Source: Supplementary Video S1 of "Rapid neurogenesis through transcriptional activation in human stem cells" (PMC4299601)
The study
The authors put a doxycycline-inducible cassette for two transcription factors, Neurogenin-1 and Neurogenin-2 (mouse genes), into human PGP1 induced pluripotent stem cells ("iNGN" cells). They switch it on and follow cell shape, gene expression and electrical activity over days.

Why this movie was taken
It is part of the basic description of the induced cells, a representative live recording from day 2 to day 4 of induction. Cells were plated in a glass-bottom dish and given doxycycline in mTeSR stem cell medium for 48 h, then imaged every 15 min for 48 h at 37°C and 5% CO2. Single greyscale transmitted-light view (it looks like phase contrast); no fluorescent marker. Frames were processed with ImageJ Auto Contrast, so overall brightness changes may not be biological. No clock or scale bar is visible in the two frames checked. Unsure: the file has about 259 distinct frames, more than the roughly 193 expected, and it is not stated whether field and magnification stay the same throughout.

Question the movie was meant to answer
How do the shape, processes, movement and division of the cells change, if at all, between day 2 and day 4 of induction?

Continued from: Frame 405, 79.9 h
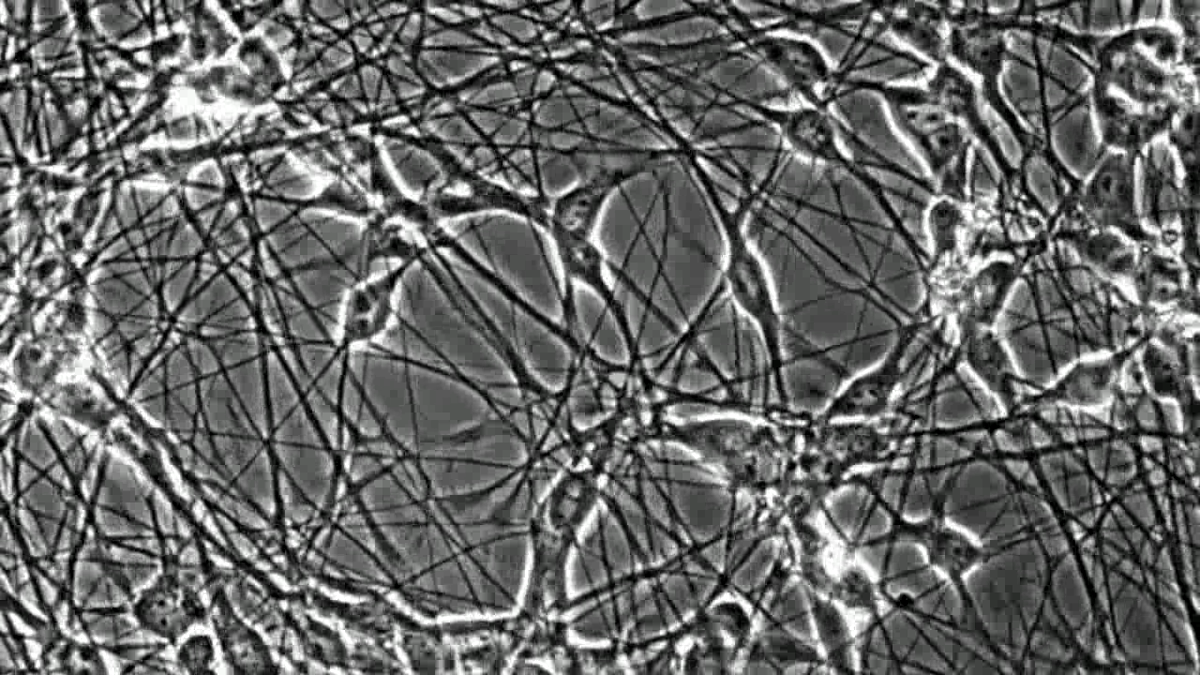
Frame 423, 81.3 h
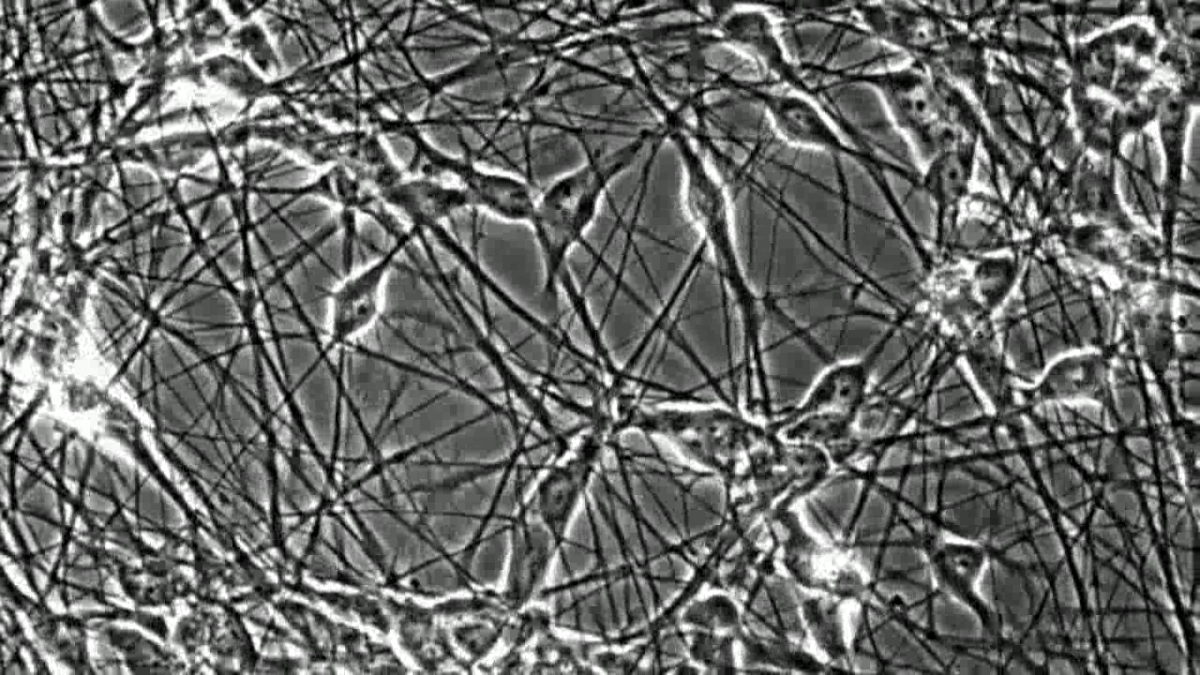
The immature neurons keep moving somata along established neurites and switching polarity without dismantling the network. The spindle between the central pair and the right refractile mass slides up its long process, reaching a higher position by 81.3 h, which fits nuclear translocation along a microtubule-supported leading process. The central tandem pair becomes one triangular soma from about 80.1 h, probably through overlap or sliding again.

The cell below the upper-left junction withdraws its thick body from that junction and by 81.3 h is compact, tethered by a thin upward process. Conversely, the multipolar cell that left the lower cluster becomes nearly bipolar by 81.1 h, so protrusion is probably being concentrated on fewer processes. Just above that cluster, an elongated soma rounds up by 81.3 h but retains a clear nucleus, without signs of mitosis.

On the left, fine neurites still converge on a radial node, probably held by adhesion and tension. Nearly identical neighbouring frames make the apparent pauses and bursts weak evidence for saltatory movement here. I see no convincing division.

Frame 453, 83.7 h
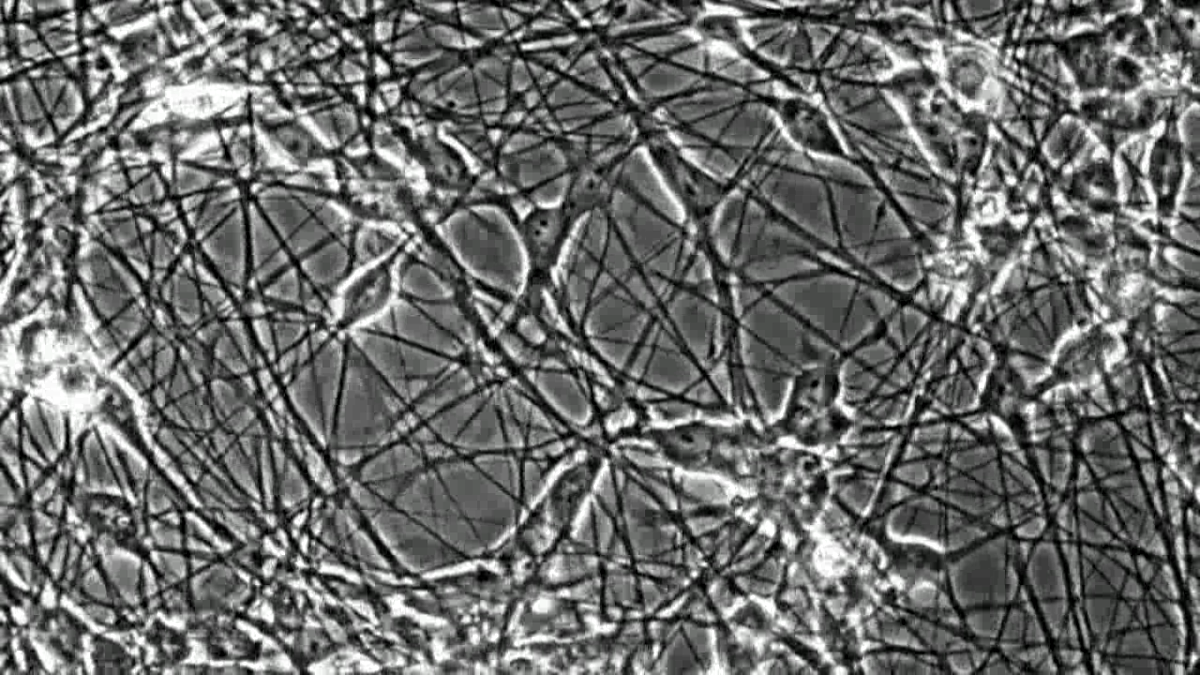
The immature neurons keep regrouping within a network that persists: cell contacts break and re-form faster than the long neurites turn over. The multipolar cell that had escaped the lower cluster gives ground again. It re-extends several processes around 81.7-82.1 h, then its body moves back against the refractile mass by about 83.1 h, leaving a broad process outward. Its outward adhesions probably yielded to tension toward the cluster, so its departure was not a commitment to migrate.

Between the upper-left group and the central tandem pair, the nearest soma withdraws from about 82.5 to 83.3 h, leaving a rounded gap. The pair is again separable as two somata, supporting overlap at 81.3 h. Below the junction, the compact cell re-elongates toward the diagonal cord, while at lower left a granular soma climbs from the bottom chain into the neurite mesh.

At right, a nucleated soma becomes distinct beside its neighbour by 83.3 h. Without prior rounding, this suggests sliding or emergence from overlap rather than division. A body in the bottom chain is round at 82.1 h and bright at 82.4 h, but crowding hides the outcome; at upper right another soma has begun to round by 83.5 h.

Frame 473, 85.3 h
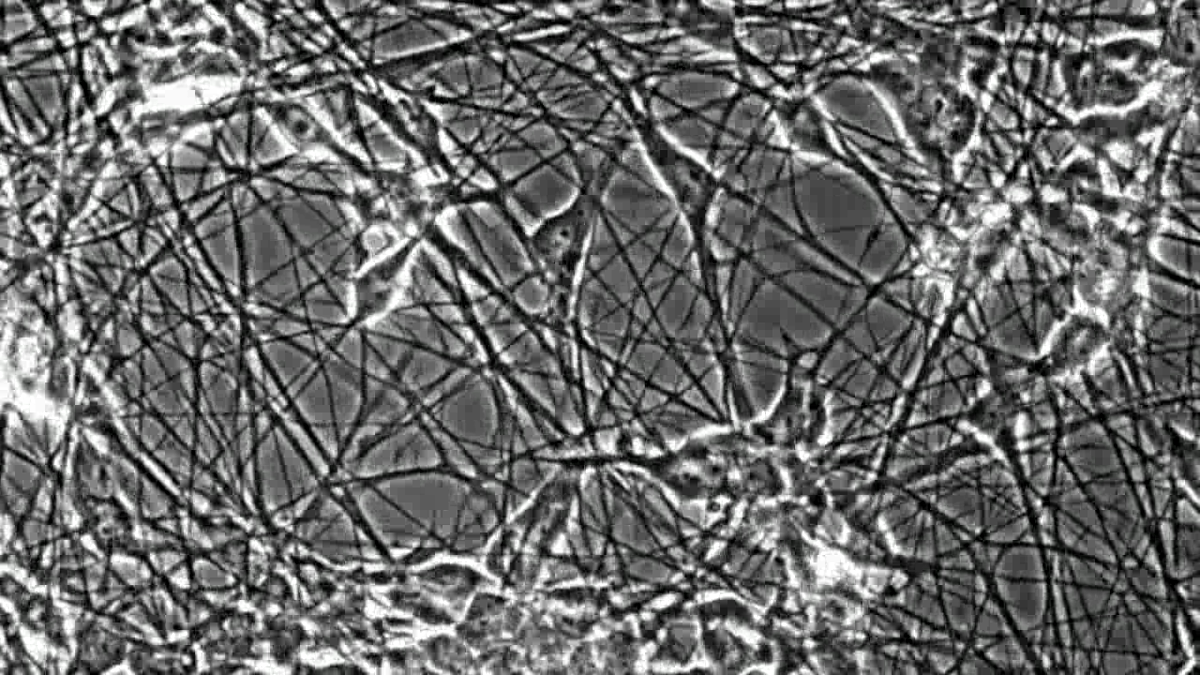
The immature neurons keep adding neurites to a network whose somata are still mobile, so outgrowth and regrouping continue together, and one cell probably divides late in the recording. At upper right a soma is a sphere with a bright halo at 83.8-84.2 h, becomes irregular and brighter at 84.5 h, and has flattened back into the nucleated group by 84.8 h. That order and duration fit mitotic rounding followed by cleavage, but I cannot resolve two daughters, so rounding without division remains possible.

Fine processes increasingly cross the left-centre bare ground, leaving smaller gaps by 85.3 h. A thicker process also reaches from the lower cluster leftward past the junction beside it, probably by extending along existing neurites. The multipolar cell that moved back against that cluster loses its broad outward edge by 85.3 h, which fits completed withdrawal under tension or adhesion.

The nearer soma of the central pair shifts and narrows over a straight lower process, consistent with nuclear repositioning. Below the upper-left junction, the compacting soma acquires a round, ring-like neighbour by 85.3 h; this could be a bleb, vacuole or debris. The left mass shifts outward, showing it is still not anchored.

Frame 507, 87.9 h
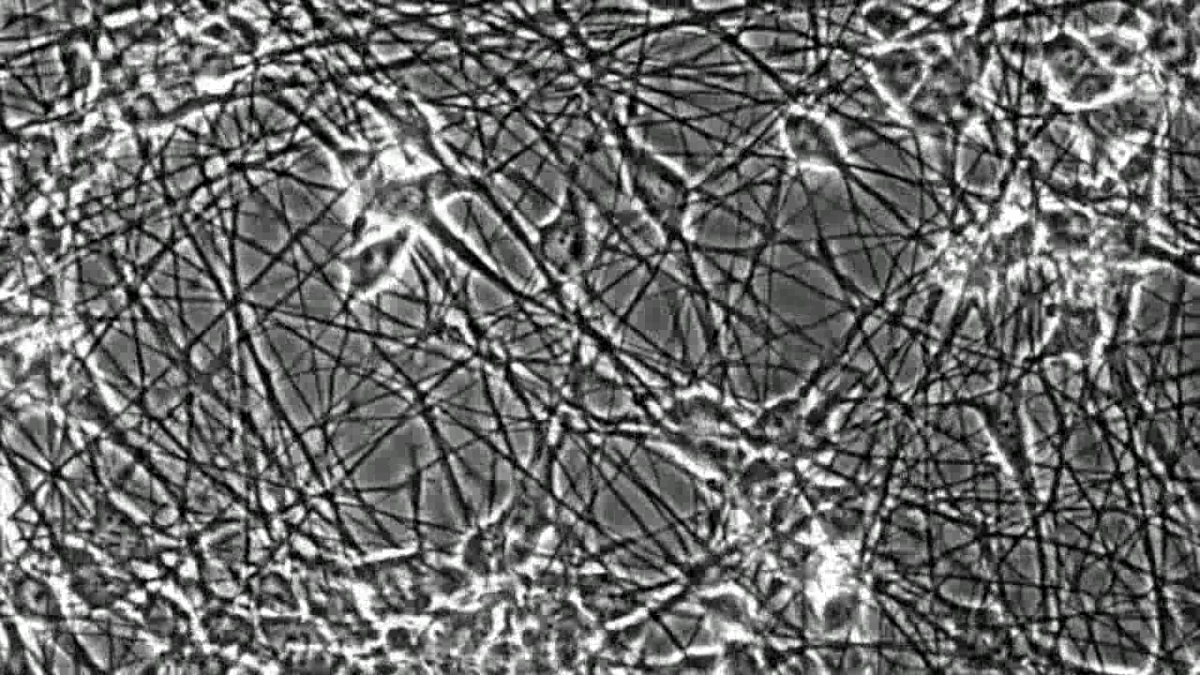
The immature neurons are drawing somata and thick processes into hubs while fine neurites keep filling the ground between them. At upper left, a nucleated soma beside the bright mass leaves its place between 85.7 and 86.1 h, and the junction is broader and more refractile by 86.6 h. It probably slid along the cord into that cluster, a burst that fits nucleokinesis. The ring-like body there is no longer distinct, so it was probably a transient bleb or debris.

The lower cluster's thick leftward process thins and withdraws from about 85.7 h, so the extension I described at 85.3 h was not stable. Actomyosin contraction probably retracts such thick processes while thin, microtubule-supported neurites persist. The forked cell above centre likewise shortens toward a compact body.

On the left, the radial node endures and a second convergence sharpens beside it from 86.6 h, suggesting adhesion under tension. The left refractile mass fades at the edge of the field, so it may be leaving view rather than dispersing. I see no convincing division in this interval.

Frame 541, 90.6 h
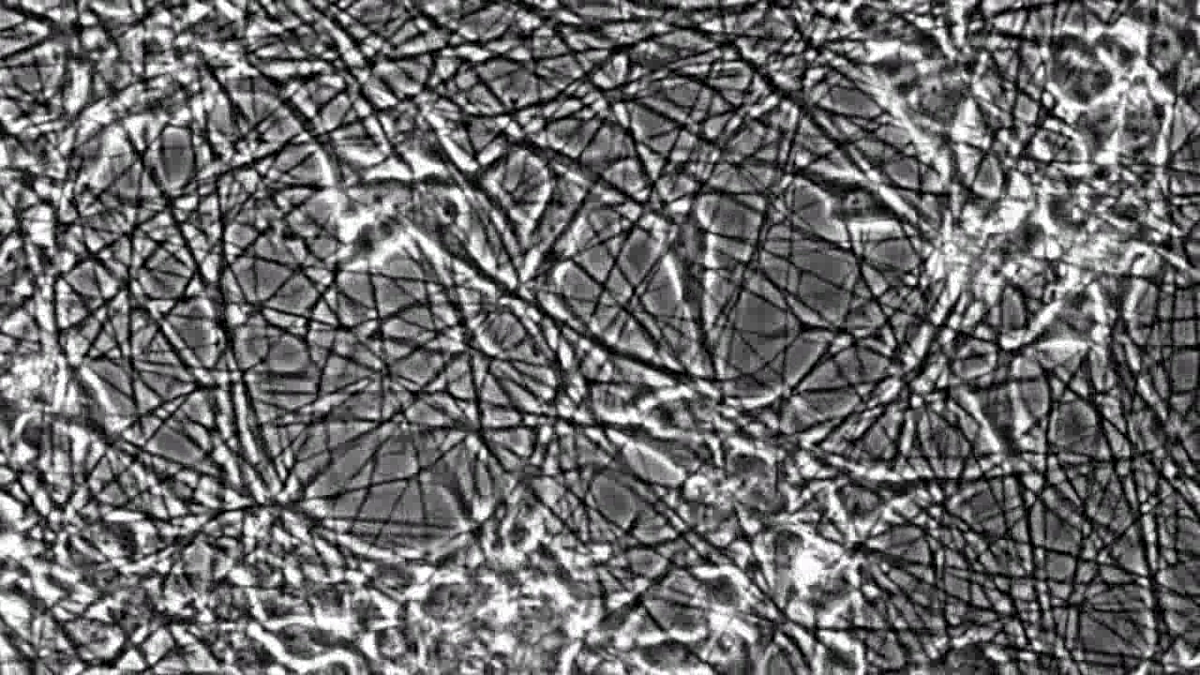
The immature neurons are still redirecting soma movement and polarity inside an increasingly dense neurite web. The forked cell above centre reverses the shortening I described at 87.9 h: from about 88.8 h its body shifts down and a thick process tapers toward the lower cluster, leaving it triangular by 90.6 h. Cytoplasm is probably entering a chosen leading process, with the nucleus following.

At upper right, the soma hanging among long neurites turns and moves toward the right refractile mass, mostly between 88.8 and 89.3 h, then advances little. Below the upper-left junction, the elongated soma draws into that cluster by about 89.8 h, as adhesion and tension would favour.

At lower left, neurites gather into a sharper radial convergence from about 89.3 h, while the one nearer the edge becomes less distinct, so such nodes can be remodelled. A broad soma beside the bottom chain is clear from 88.4 to 89.8 h, then less distinct. I see no convincing division.

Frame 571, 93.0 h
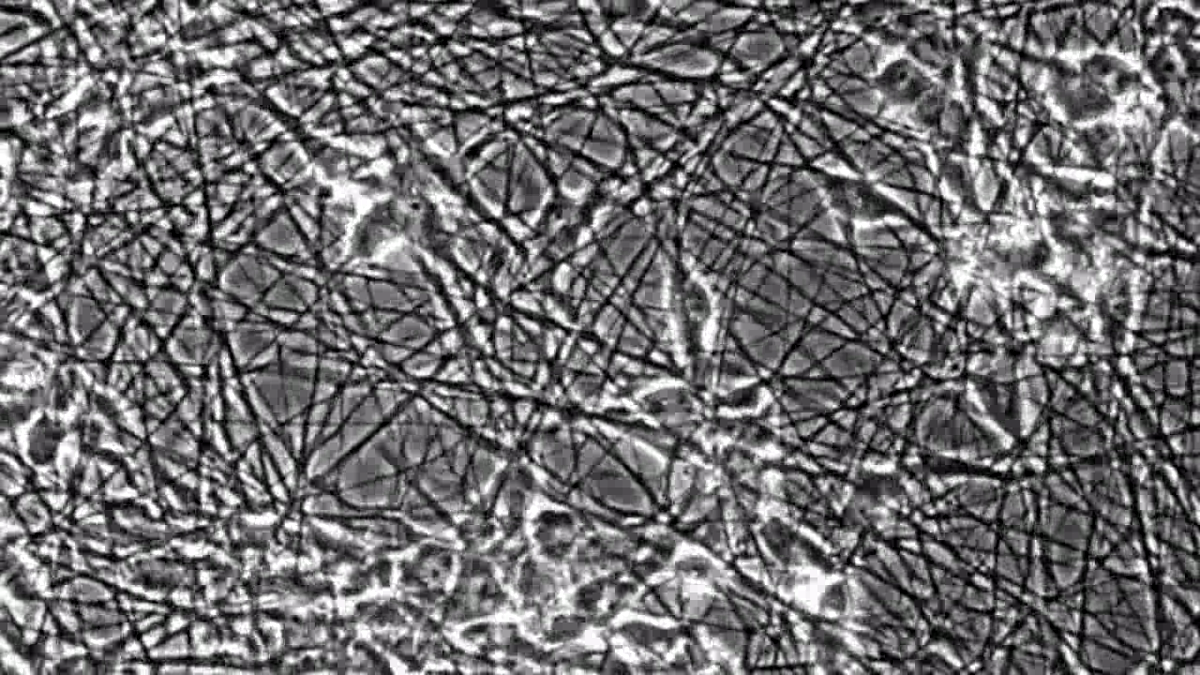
The immature neurons are completing moves begun earlier while neurites spread more evenly through remaining gaps. The triangular cell above centre carries its thickest part down the leading process: its bulk lies at the upper end until about 91.4 h, a spindle-shaped swelling appears partway down by 92.2 h, and it lies lower still at 93.0 h. This supports my earlier guess that the nucleus would follow the process, probably drawn by dynein on microtubules and pushed by actomyosin behind it.

At upper right, the soma near the right refractile mass tilts along a diagonal neurite by about 92.2 h but gains little ground, so contact guidance continues without net migration. The lower-left radial convergence loosens as thin neurites recross the adjoining gap, another sign that such nodes are temporary.

A nucleated soma becomes clear at the bottom chain's upper edge by 93.0 h. A small bright body wedged between somata of that chain at 91.9-92.8 h, brightest at 92.2 h, has no visible cell outline or nucleus, so it is more likely debris or a refractile gap between cells than a mitosis.

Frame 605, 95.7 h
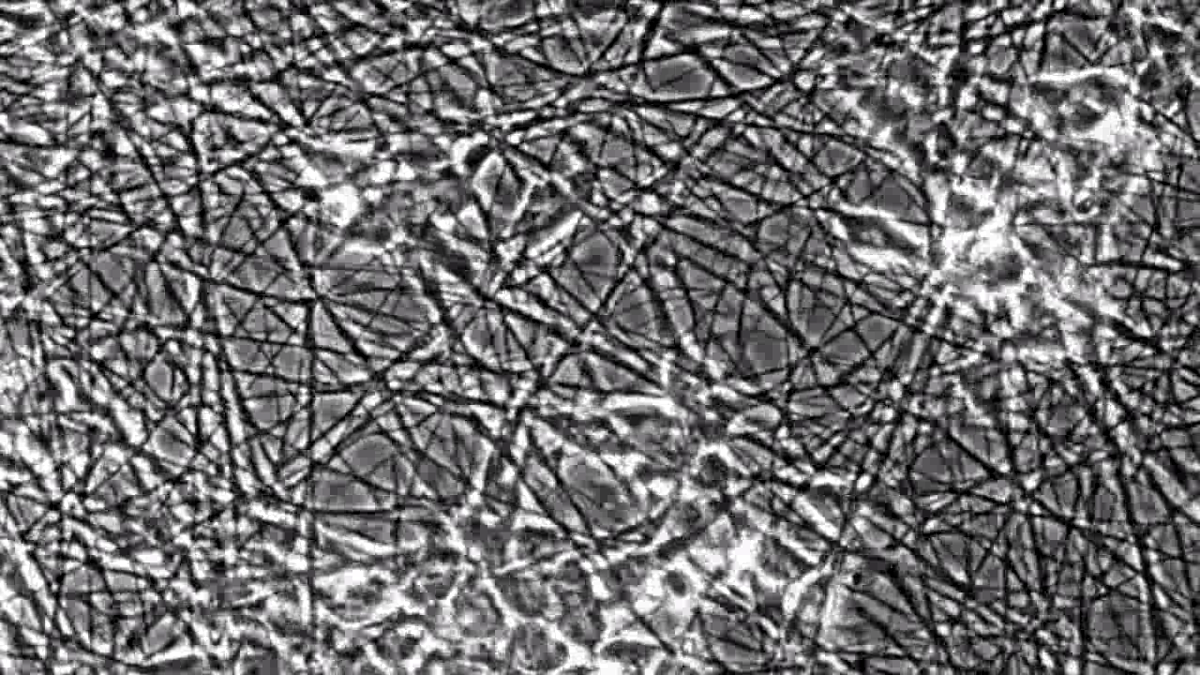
The immature neurons are finishing individual migrations by joining hubs, and the cords between hubs are being rerouted. The spindle-shaped soma above the lower cluster keeps descending: its widest, nucleus-bearing part nears the cluster's upper edge by 94.3-94.8 h, and by 95.7 h it is no longer distinct, with only slender processes left along its path. It has probably entered the cluster by nucleokinesis, although overlap prevents me from assigning it to a particular soma there.

Beneath the right refractile mass, the triangular cell rises from about 94.3 h and is no longer separate by 95.7 h, probably drawn into that group. The thick horizontal cord below it is lost, while oblique bundles now run from the mass toward the lower cluster. Tension and adhesion probably realigned neurites along this axis.

Fine neurites recross left-centre ground as the lower-left convergence becomes indistinct. Near day 4, network density has clearly increased, but positions remain unsettled. I see no division in this interval, though somata are now so crowded that one could be hidden.

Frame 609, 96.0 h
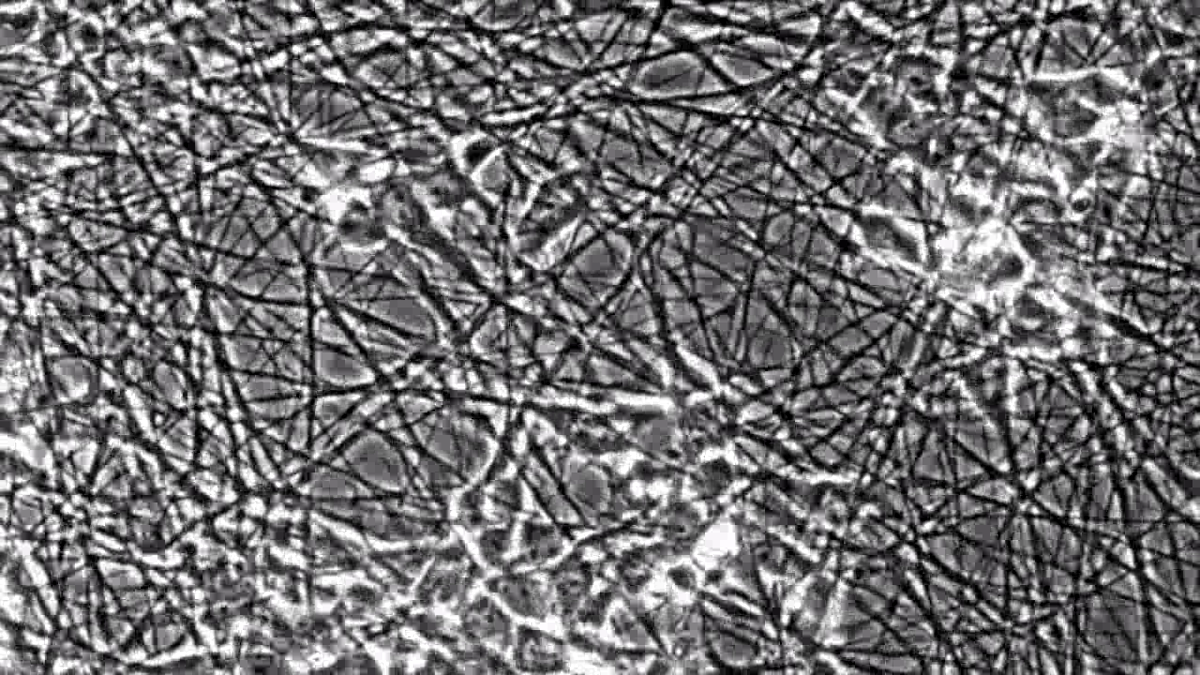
The immature neurons end the recording still re-tensioning their network rather than settling. A straight thick cord now enters the lower cluster from the left and a second curves in from above, probably neurites zipped together by adhesion and pulled taut. The oblique bundles from the right refractile mass have become less distinct, so the realignment I described at 95.7 h was not stable.

At the upper-left junction, a rounded soma stands clear beside the refractile spot, and a thick process runs from the group toward the centre. Soma sliding and process thickening could both explain this. Most changes appear together in one step, so their speed cannot be judged.

Over these two days, separate spindle-shaped and multipolar cells have built a dense neurite web around shifting somatic hubs. Division was rare but not absent: two cells rounded and split, near 57 and 66 h, and a third probably did near 84 h. This fits cell-cycle exit in most cells with a dividing minority; crowding could hide later mitoses, and shape cannot show synapses or excitability.

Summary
Doxycycline-driven Neurogenin-1 and -2 are known to activate neuronal genes and favour cell-cycle exit. Here, in human stem cells, the visible output is neurite growth, soma migration and network assembly, with a few residual divisions. At 48 h the cells are already mostly separate spindles and flat, spiky multipolar cells, with a few long processes. Growth cones extend, retract and regrow (51–59 h), and by 64.6–69.5 h long, thin neurites span the open ground. Somata slide along them, probably by nucleokinesis, and gather into hubs joined by thick cords. Meanwhile two cells round up and split, near 57 and 66 h.

From about 73 h the web densifies, although branches clear and regrow (75–78 h) and cells leave and rejoin clusters (78–85 h). A third cell probably divides near 84 h. One soma moves down its leading process between 91.4 and 94.8 h. By 96 h a dense neurite mesh surrounds crowded hubs and is still being rearranged. Adhesion and tension probably shape it. Individual cells remain reversible in polarity and position, while the population steadily gains neurites.

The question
The movie answers most of this. Shape and processes change clearly: spread multipolar and spindle cells at 48 h give way to compact somata, often bipolar where isolated, within a neurite lattice at 69.5 h that is denser at 79.9, 87.9 and 96.0 h. After normalising contrast, featureless bare ground falls from about half the field to about a seventh. Movement continues throughout, but speeds are uncertain: there are only about 145 distinct images, which means 36 h at the stated 15 min or about 20 min apart over 48 h, and the whole field drifts slowly by roughly a tenth of its width and a fifth of its height.

Division continues in a minority. At 56.7–57.9 h and 65.4–67.1 h one cell becomes a bright sphere, then two rounded bodies, then respreads. At 83.5–84.8 h a soma rounds and flattens on a similar schedule, but daughters are not resolved. Other roundings (49.6, 60.0–61.3, 63.3, 74.7 h) show no second cell. Late crowding means the count is a minimum, and it cannot show a falling rate. There is no uninduced control, so the movie alone cannot attribute these changes to Neurogenins.

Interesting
First, some cells divide among neurite-bearing neighbours after more than two days of doxycycline. They could be cells with weak or late transgene expression, or neuronally committed cells making a last division. In mouse stem cells given Ngn2, non-differentiating cells keep proliferating (PMC3374837). I am confident of two divisions and unsure of their identity. Live reporters of transgene level and cell-cycle phase, with EdU and later neuronal staining of tracked daughters, would decide.

Second, somata gather into hubs, yet one cell leaves the lower cluster near 79 h and returns by about 83 h. This could reflect a balance between cell adhesion, substrate adhesion and neurite tension. I am moderately sure of the return and unsure of the cause. Laser-cutting cords, inhibiting myosin II, blocking N-cadherin or NCAM, or varying the coating would test it.

Third, neurites form radial convergences without an obvious soma at the centre, which sharpen (86.6–89.3 h) and then loosen (93–95.7 h). They could be temporary adhesion sites, zipped bundles or chance crossings; my confidence is low. In olfactory axon cultures adhesion favours zippering and tension opposes it (PMC5478281). Membrane and focal-adhesion reporters at higher magnification, with tension-release cuts, would distinguish these.

